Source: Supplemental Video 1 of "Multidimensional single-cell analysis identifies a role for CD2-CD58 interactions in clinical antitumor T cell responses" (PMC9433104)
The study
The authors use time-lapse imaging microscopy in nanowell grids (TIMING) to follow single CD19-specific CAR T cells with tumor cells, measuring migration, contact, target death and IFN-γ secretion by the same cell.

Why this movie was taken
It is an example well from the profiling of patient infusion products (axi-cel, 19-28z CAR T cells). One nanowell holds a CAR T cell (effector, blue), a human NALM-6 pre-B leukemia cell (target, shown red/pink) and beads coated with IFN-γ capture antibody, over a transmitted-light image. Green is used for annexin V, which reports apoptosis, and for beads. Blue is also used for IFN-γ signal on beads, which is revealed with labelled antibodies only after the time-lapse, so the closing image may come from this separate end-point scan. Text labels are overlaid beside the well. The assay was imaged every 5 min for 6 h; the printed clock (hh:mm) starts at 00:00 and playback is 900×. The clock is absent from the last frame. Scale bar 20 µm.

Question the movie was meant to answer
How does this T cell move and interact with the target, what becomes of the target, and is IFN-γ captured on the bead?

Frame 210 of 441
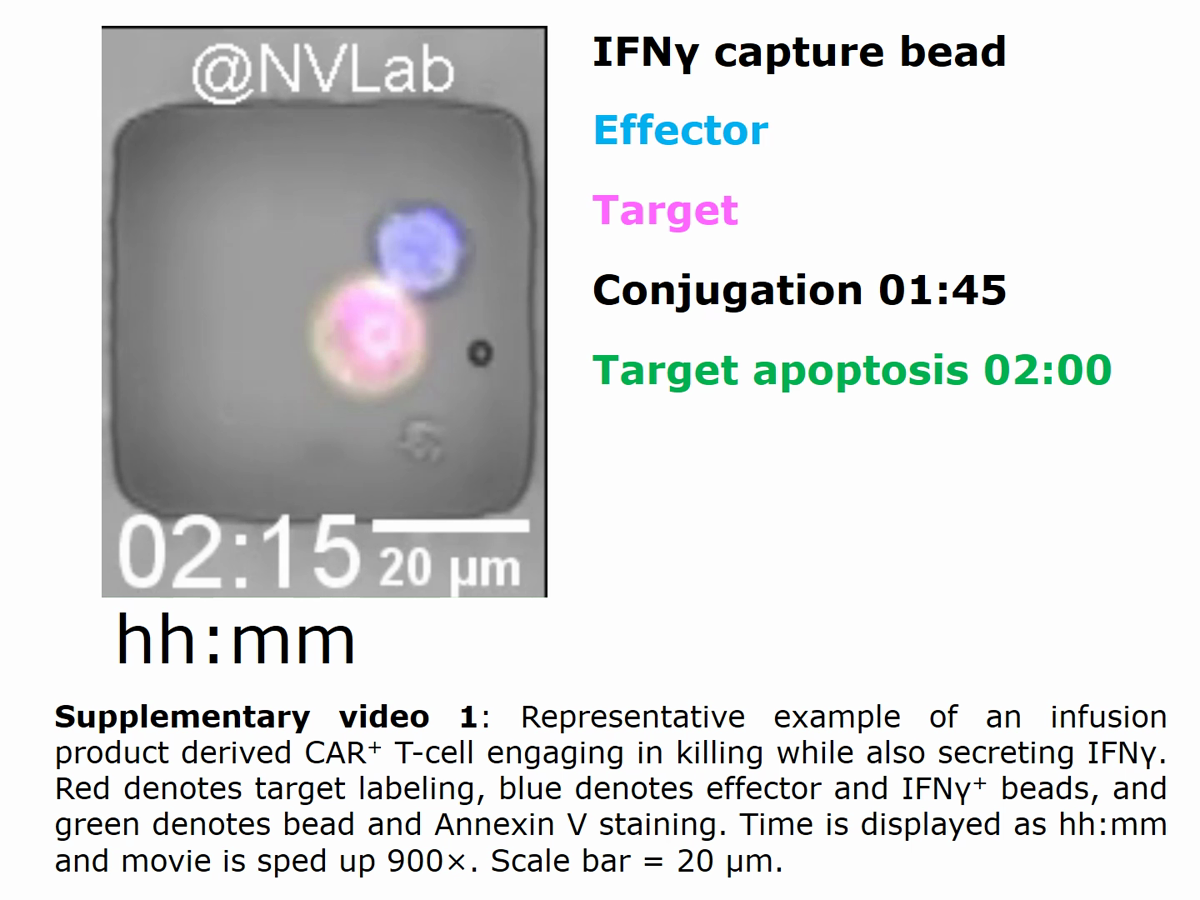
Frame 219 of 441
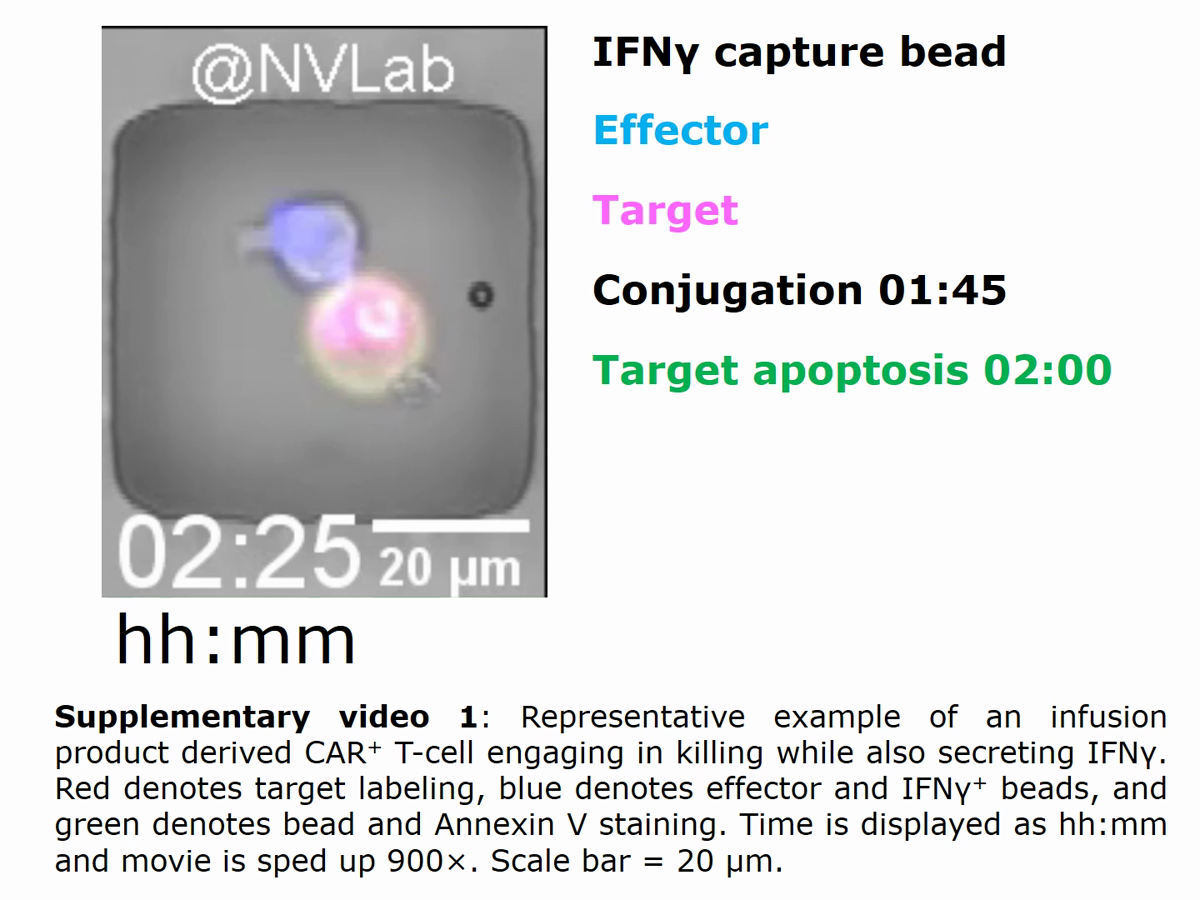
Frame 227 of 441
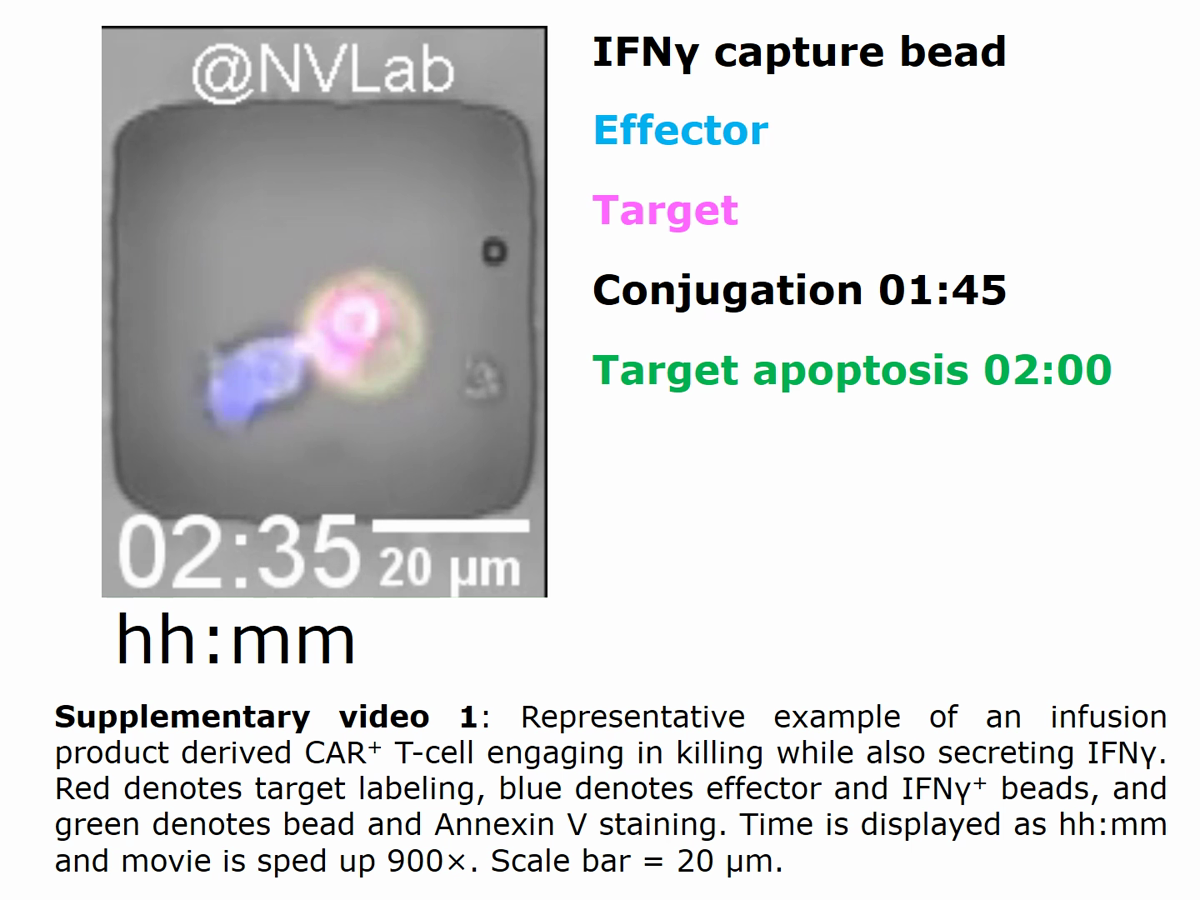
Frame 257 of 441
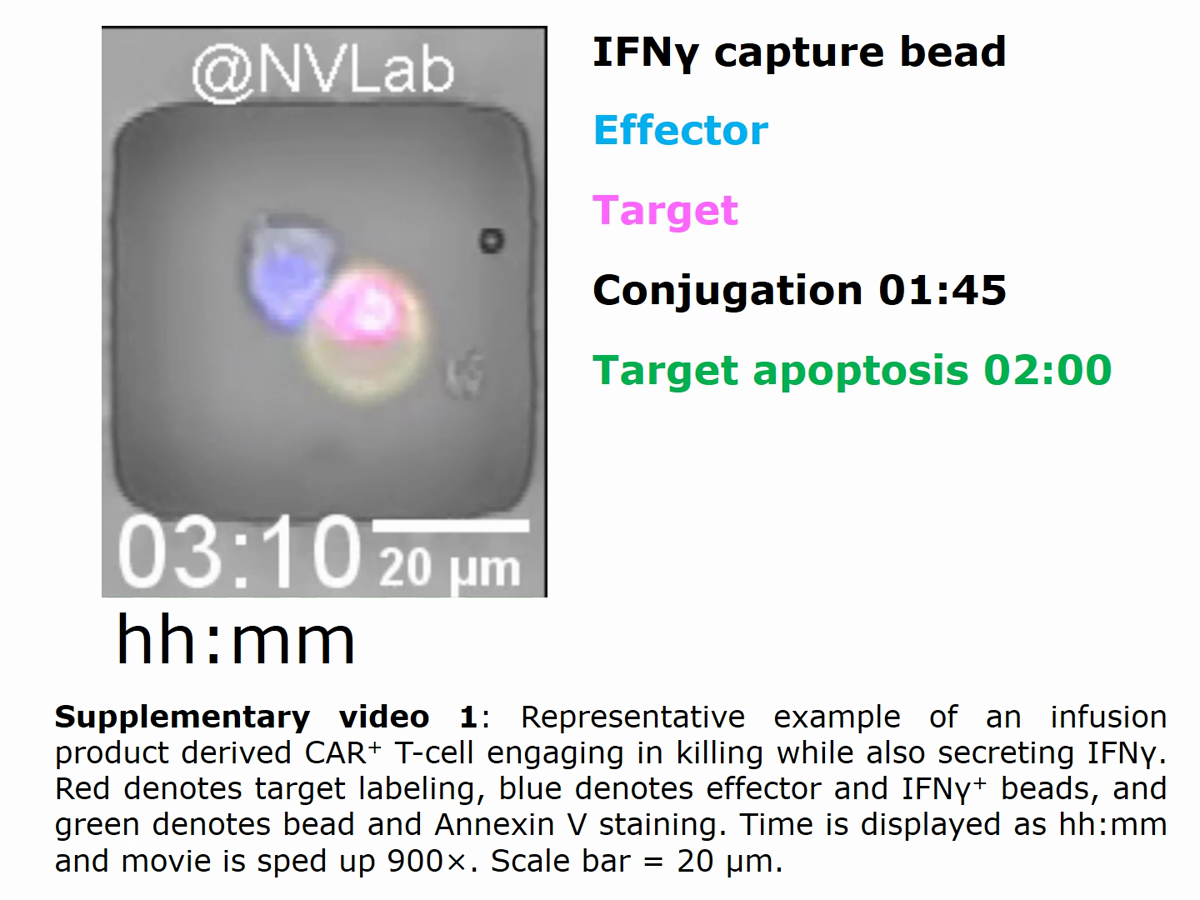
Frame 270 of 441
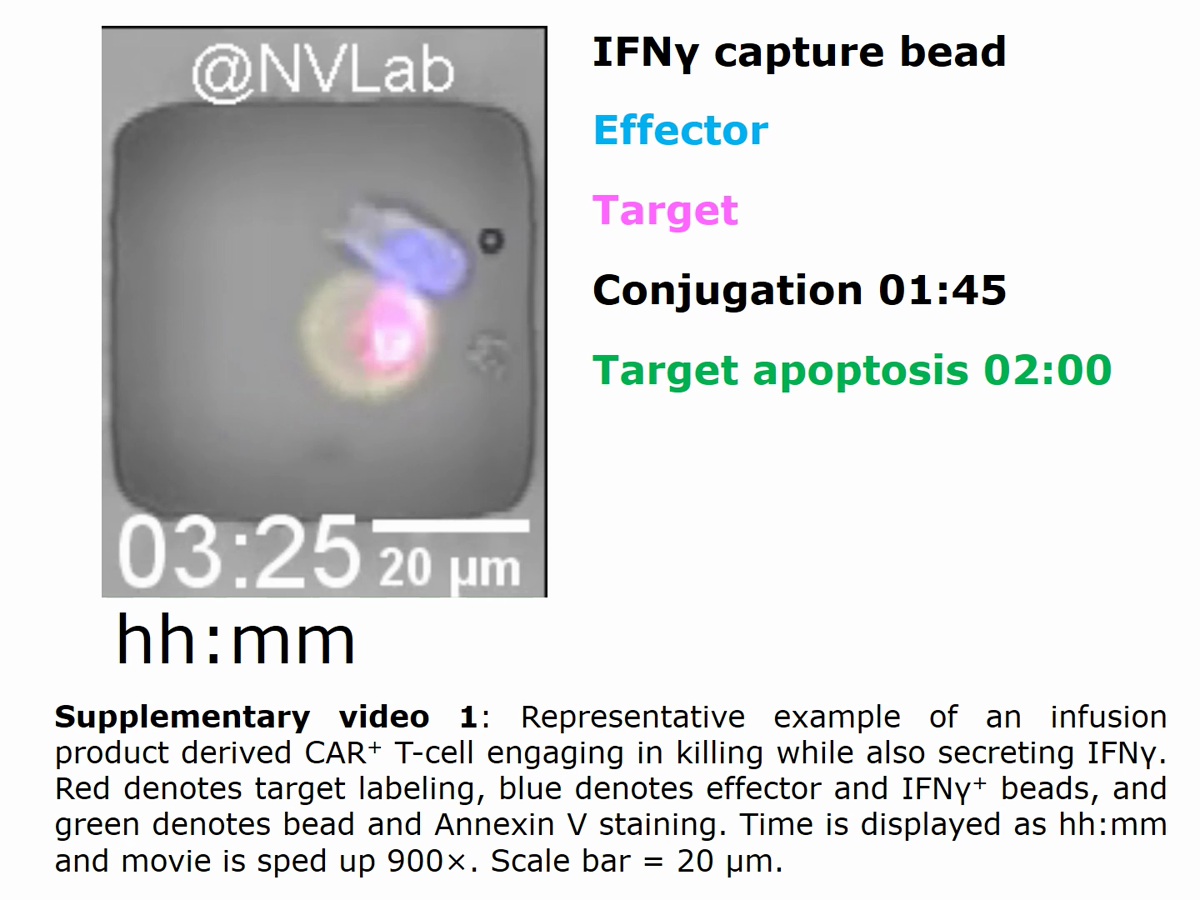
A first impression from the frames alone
T cell repolarizes outward but stays anchored by its rear to a dead target for four hours. Seen: by 02:05 the contact has narrowed to a small junction. The T cell then repeatedly forms a dye-poor front pointing away (02:25, 02:35, 03:45, 04:55, 05:00, 05:40-06:00), with its dye-rich end at the target, yet it never separates. Annexin V is present on the target throughout. Established: killers usually detach once target caspases act, and T cells can carry an adhesive uropod. Inference: the synapse has been converted into a uropod-like anchor. The release signal may have worked for polarity while adhesion failed to let go, so synapse dissolution and de-adhesion would be separate steps. Candidate anchors are residual CAR-CD19 bonds, integrins, a drawn-out membrane bridge, or T cell phosphatidylserine receptors binding the exposed lipid.

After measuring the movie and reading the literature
Killer T cell stays tethered to its victim
After killing a leukemia cell within about 20 minutes, this one engineered T cell kept touching the corpse in every image until filming stopped four hours later, and in three short bouts it stretched away without coming free.

What could not be tested comes first: there is no actin, uropod or receptor marker, no blockade, and nothing between 5-min samples. The cause of the attachment is therefore unknown, and 'uropod-like anchor' is an inference.

What is seen is a T cell that does not leave its victim. It met the leukemia cell at 01:40-01:45, the target is labelled apoptotic at 02:00, and the two were still together at 06:00. In 47 of 48 samples from 02:05 they form one object, and in the other the gap is about one pixel; the same test separates them in all 19 samples from 5 to 95 min. The end-point scan after washing still shows contact.

The first reader's polarity claim is partly right. Most samples (31 of 48) are not polarised, and at 02:35 the dye-rich end points outward. From 03:00, sixteen are polarised: the dye-poor end points away in eleven, sideways or obliquely in five, toward the corpse in none, which is partly trivial because the corpse blocks that side. These make about three pull-away bouts, the longest reaching 25.5 µm, with a thin neck at 05:00. The corpse's cap turned with the T cell (step correlation 0.53), but segmentation may inflate this.

Is the dye-poor end the front? In target-free Video 2 it agreed with the step just taken in 25 of 31 steps, but did not predict the next (19 of 31, p=0.14). So a rear attachment is likely, not shown.

In both other killing wells contact outlasted death. Video 5 shows the outward front with the dye-rich end at the corpses until 06:00, with one possible gap at 02:10. In Video 4 fronts point mostly sideways, and the cell leaves after about 130 min. Thus the combined behaviour appears in 2 of 3 chosen wells.

Figure 1B prints this well without comment. The paper reports that killers detach before apoptosis, but its contact measure ends at target death, so these hours are not counted. One well does not refute that population result.

The nearest opened paper found that only 60% of untreated NK cells release lysed targets, and 20% when CD16 shedding is blocked. Another found naive T cells staying for over 3 h on antigen spots while in motile mode. What remains is a CAR T cell combining both. The main rival is a persisting or re-formed synapse with shape fluctuation. Verdict: real attachment, partly confirmed polarity, a new case of a known kind.

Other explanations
(1) Persisting or repeatedly re-formed synapse with shape fluctuation: 0.3. For: rounded, closely apposed episodes fill most of the time (31/48 not polarised). Against: pull-away bouts with a neck; 0/16 fronts toward the target, though the target itself makes that unlikely.
(2) Confinement or chance re-contact in a roughly 50 µm well: 0.07. For: small well, 5-min sampling. Against: 0/19 pre-contact samples joined versus 47/48 after; Video 4 separates and stays apart.
(3) Dye-poor end is a passive bleb or not the front: 0.15. For: no actin marker; next-step test in Video 2 not significant. Against: spiky, changing shape like the free migrator; previous-step test 25/31.
(4) Sick or dying T cell: 0.08 during filming. For: swollen, dye-poor cell in the end scan. Against: active shape change to 06:00; the scan follows 30 min incubation, washing and staining, so the swelling cannot be dated.
Anchor (CAR-CD19, LFA-1, CD2-CD58, PS receptor, membrane bridge): cannot tell. Video 4 targets lack CD58, so CD2-CD58 is not needed for about 130 min of attachment there. No target dye was clearly seen along the neck above blur.

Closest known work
NEAREST: PMC6122987 (opened). NK cells in microwells or Matrigel: an NK cell with CD16 shedding blocked stays on a dead target to 480 min; even without inhibitor only 60±14% detach from lysed targets (20±9% with it). Same: kill succeeds, release fails for hours. Differs: NK/CD16; no rear-held, outward-polarised cell in the passages read. 
PMC5775504 (opened): naive CD8 T cells keep motile kinapses over 3 h on antigen spots. Same: motile polarity with lasting contact. Differs: printed anti-CD3, no killing. 
PMC9299089 (opened): NKG7 loss delays T cell detachment, likewise loss of perforin. Differs: impaired killing. 
PMC4820656 (opened): no matching passage. 
PMC2965768 and PMC7614748: abstracts only (uropod contacts in HIV transfer; ectocytosis and disengagement). 
Left as new: only the combination, in a CAR T cell, of lasting corpse contact with intermittent outward polarity.

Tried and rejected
First blue-to-target gap measure gave false gaps up to 31 px because the pale annexin shell and neck were missed; replaced by whole-cell masks. The 0-min cell mask failed and is excluded. Angle-level correlation of 0.95 rejected: shifted nulls reach 0.91. The step correlation is kept as suggestive only, because the target mask is cut by the T cell. Video 2 was rerun with wall and clock leaks excluded. Dye transfer or membrane bridge along the neck: not shown. 'Outward fronts' in Video 4, and at 02:25-02:35 here, withdrawn.

